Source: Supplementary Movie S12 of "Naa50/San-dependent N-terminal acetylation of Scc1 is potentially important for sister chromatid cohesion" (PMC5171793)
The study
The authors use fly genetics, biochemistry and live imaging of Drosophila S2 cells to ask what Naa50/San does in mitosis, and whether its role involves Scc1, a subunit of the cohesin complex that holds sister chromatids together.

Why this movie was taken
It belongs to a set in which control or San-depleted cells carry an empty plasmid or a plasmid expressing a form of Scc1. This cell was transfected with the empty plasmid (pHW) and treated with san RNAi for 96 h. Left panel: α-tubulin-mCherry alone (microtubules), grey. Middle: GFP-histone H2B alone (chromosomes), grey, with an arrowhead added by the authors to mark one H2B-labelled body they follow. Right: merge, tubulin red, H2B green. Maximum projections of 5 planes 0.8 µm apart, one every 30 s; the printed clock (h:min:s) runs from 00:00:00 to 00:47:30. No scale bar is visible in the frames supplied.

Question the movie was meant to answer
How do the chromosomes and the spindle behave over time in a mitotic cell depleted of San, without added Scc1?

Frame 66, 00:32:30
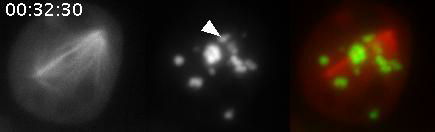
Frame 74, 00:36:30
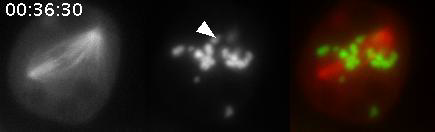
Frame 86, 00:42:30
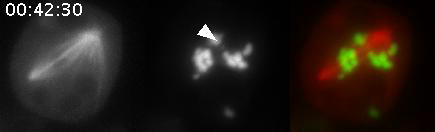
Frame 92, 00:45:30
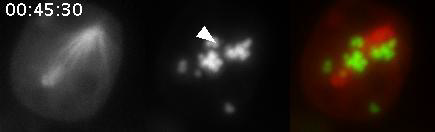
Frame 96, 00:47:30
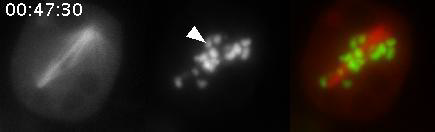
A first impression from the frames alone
Spindle turning may bring the first pole within capture range of the stranded chromosome. Frames: the body hardly moves, but as the spindle turns and the first pole comes inward, the projected distance from that pole to the body falls by roughly a third by eye between 28:30 and 45:30. At 28:30 the two poles were about equally far away; by 45:30 the first pole was clearly nearer. The fast run starts just after this, from 46:00. The notes credit capture but not this changing geometry. Inference: pole motion may rescue lost chromosomes by moving the zone searched by microtubules. The oblique bundle of the broad pole also fades then, so removal of outward push is a competing cause. Depth is not known.

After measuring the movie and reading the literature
A spindle pole jumps before chromosome retrieval
In one cell a spindle pole jumped about 30% nearer to a stranded chromosome shortly before it was pulled back in, but the approach was sudden rather than gradual and the chromosome did not start out towards that pole, so whether the jump rescued it is untested.

The tests that would decide this could not be run: depth, more captures, a kinetochore marker, or perturbing the pole. What follows is one cell with two retrievals.

In cells that lose cohesion early, single chromatids are repeatedly caught and released by spindle microtubules. Here one H2B body was thrown to the lower cortex at about 27:00-27:30, stayed about 18 minutes, and was pulled back from 46:00. The first reader proposed that spindle turning brought the first pole within capture range.

The endpoints hold: the projected first-pole distance is 67.5 px early and 47 px at 45:30, about 30% less, while the broad pole stays 70-73 px away. The course does not. Against a fixed body the distance has no slope from 27:30 to 43:30; with the tracked body it declines slightly, 0.32 px/min. At 43:30 it was back at 67.8 px. Most of the shortening is one jump of the pole between 43:30 and 45:30. The bundle said to fade is, just before the run, no weaker than at 28:30, though below its later peak.

The run began towards mid-spindle or the broad pole: cosines to the first pole are 0.57 and 0.73 for the first two steps, against 0.99 and 0.89 to the broad pole. The first of these steps is close to jitter. The path then bent to the first pole and ended beside it, which favours the first reader. Capture on the side of an unresolved microtubule could give such a curve, so direction does not refute the idea.

An earlier body reached the cortex at 5:30 and returned from about 6:30. The first pole stepped inward then too, but the body went to the other pole; those frames are dim. So 2 of 2 retrievals went with a step, yet 3 of 5 steps had no retrieval, one of them with a body stranded and one just before ejection. No single capture distance fits both events. A chromosome coming into focus beside the pole during the second step shows that depth was changing.

None of five other movies, coarsely viewed, offered a comparable event. The source text searched and Figs 2 and 7 do not treat pole position; supplementary figure pages were not viewed. That moving microtubules or shortened distance can alter capture is known. My reading is ordinary recapture, with the pole's jump an unproven contributor.

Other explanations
1. Pole motion brings the body into range (first reader): about 15-20%. For: the lowest distance came right before the run, and the last two steps went to the first pole. Against: no gradual approach, initial direction, first event going to the other pole. A single capture distance does not fit: in event 2 distances of 57-59 px (frames 68-71, 79-81) gave no capture, while in event 1 retrieval went with 64-68 px from the first pole. Untested in depth; n=2 events, one cell.

2. Body and pole both respond to one mechanical change (tilt, or an unresolved link): about 15%. For: a chromosome comes into focus and sharpness dips at 44:00-46:00. Against: the body stays put until 45:30 while the pole moves.

3. Loss of outward push as the oblique bundle fades: about 5%. For: contrast declines from its peak (0.154) to 0.132 before the run. Against: that is still above its value at 28:30 (0.117).

4. Projection artefact, with the shortening partly a change in z: not excluded. Measured spindle length stays 64-68 px over frames 88-92, against a large tilt of the whole spindle, but the body's depth is unknown.

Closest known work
Nearest, PMC4863148 (passages opened): fission yeast meiosis I; microtubules pivot about the pole and capture kinetochores, and density is higher near the pole. Same: moving the searched zone, or nearness to a pole, affects capture. Different: microtubules pivot about the pole, where here the pole itself shifts; its abstract says pivoting and dynamics have a small effect there. It cites mitotic pivoting work that I did not open.

PMC13258745 (passages opened): human cells; an actomyosin network pushes peripheral chromosomes inward and eases first contact with the spindle. Different: the chromosome is moved, not the pole; early prometaphase; causal perturbation.

PMC6168270 (passages opened): Drosophila embryos; isolated chromatids after cohesin loss cycle through attachment and detachment. Same behaviour; no pole-distance analysis in passages read.

PMC5372006 (passages opened): review; dynein carries peripheral chromosomes along astral microtubules to a pole, polar ejection pushes outward. No pole-motion rescue in passages read.

PMC3983083 (seen in search only): astral microtubule pivoting searches for cortical sites in budding yeast.

Left as new: only the coincidence of a pole step with retrieval of a stranded chromatid, 2 of 2 retrievals in one S2 cell, cause untested.

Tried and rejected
A first pole tracker mislocated the left tip and was replaced by an axis-fit tracker checked by overlay. The arrowhead disturbed early-frame right-pole detection in a check and was masked in a check. The body position at frame 96 from a check was wrong and was replaced by re-centred tracking. Frames 8-18 are globally dim, so pole fits at frames 14-15 and body positions in the first event are less certain. Bundle fading was tested and not supported. No statistical test of steps against retrievals was made: two retrievals are too few. The 7 px step threshold was chosen after seeing the track. The other movies were viewed, not tracked.

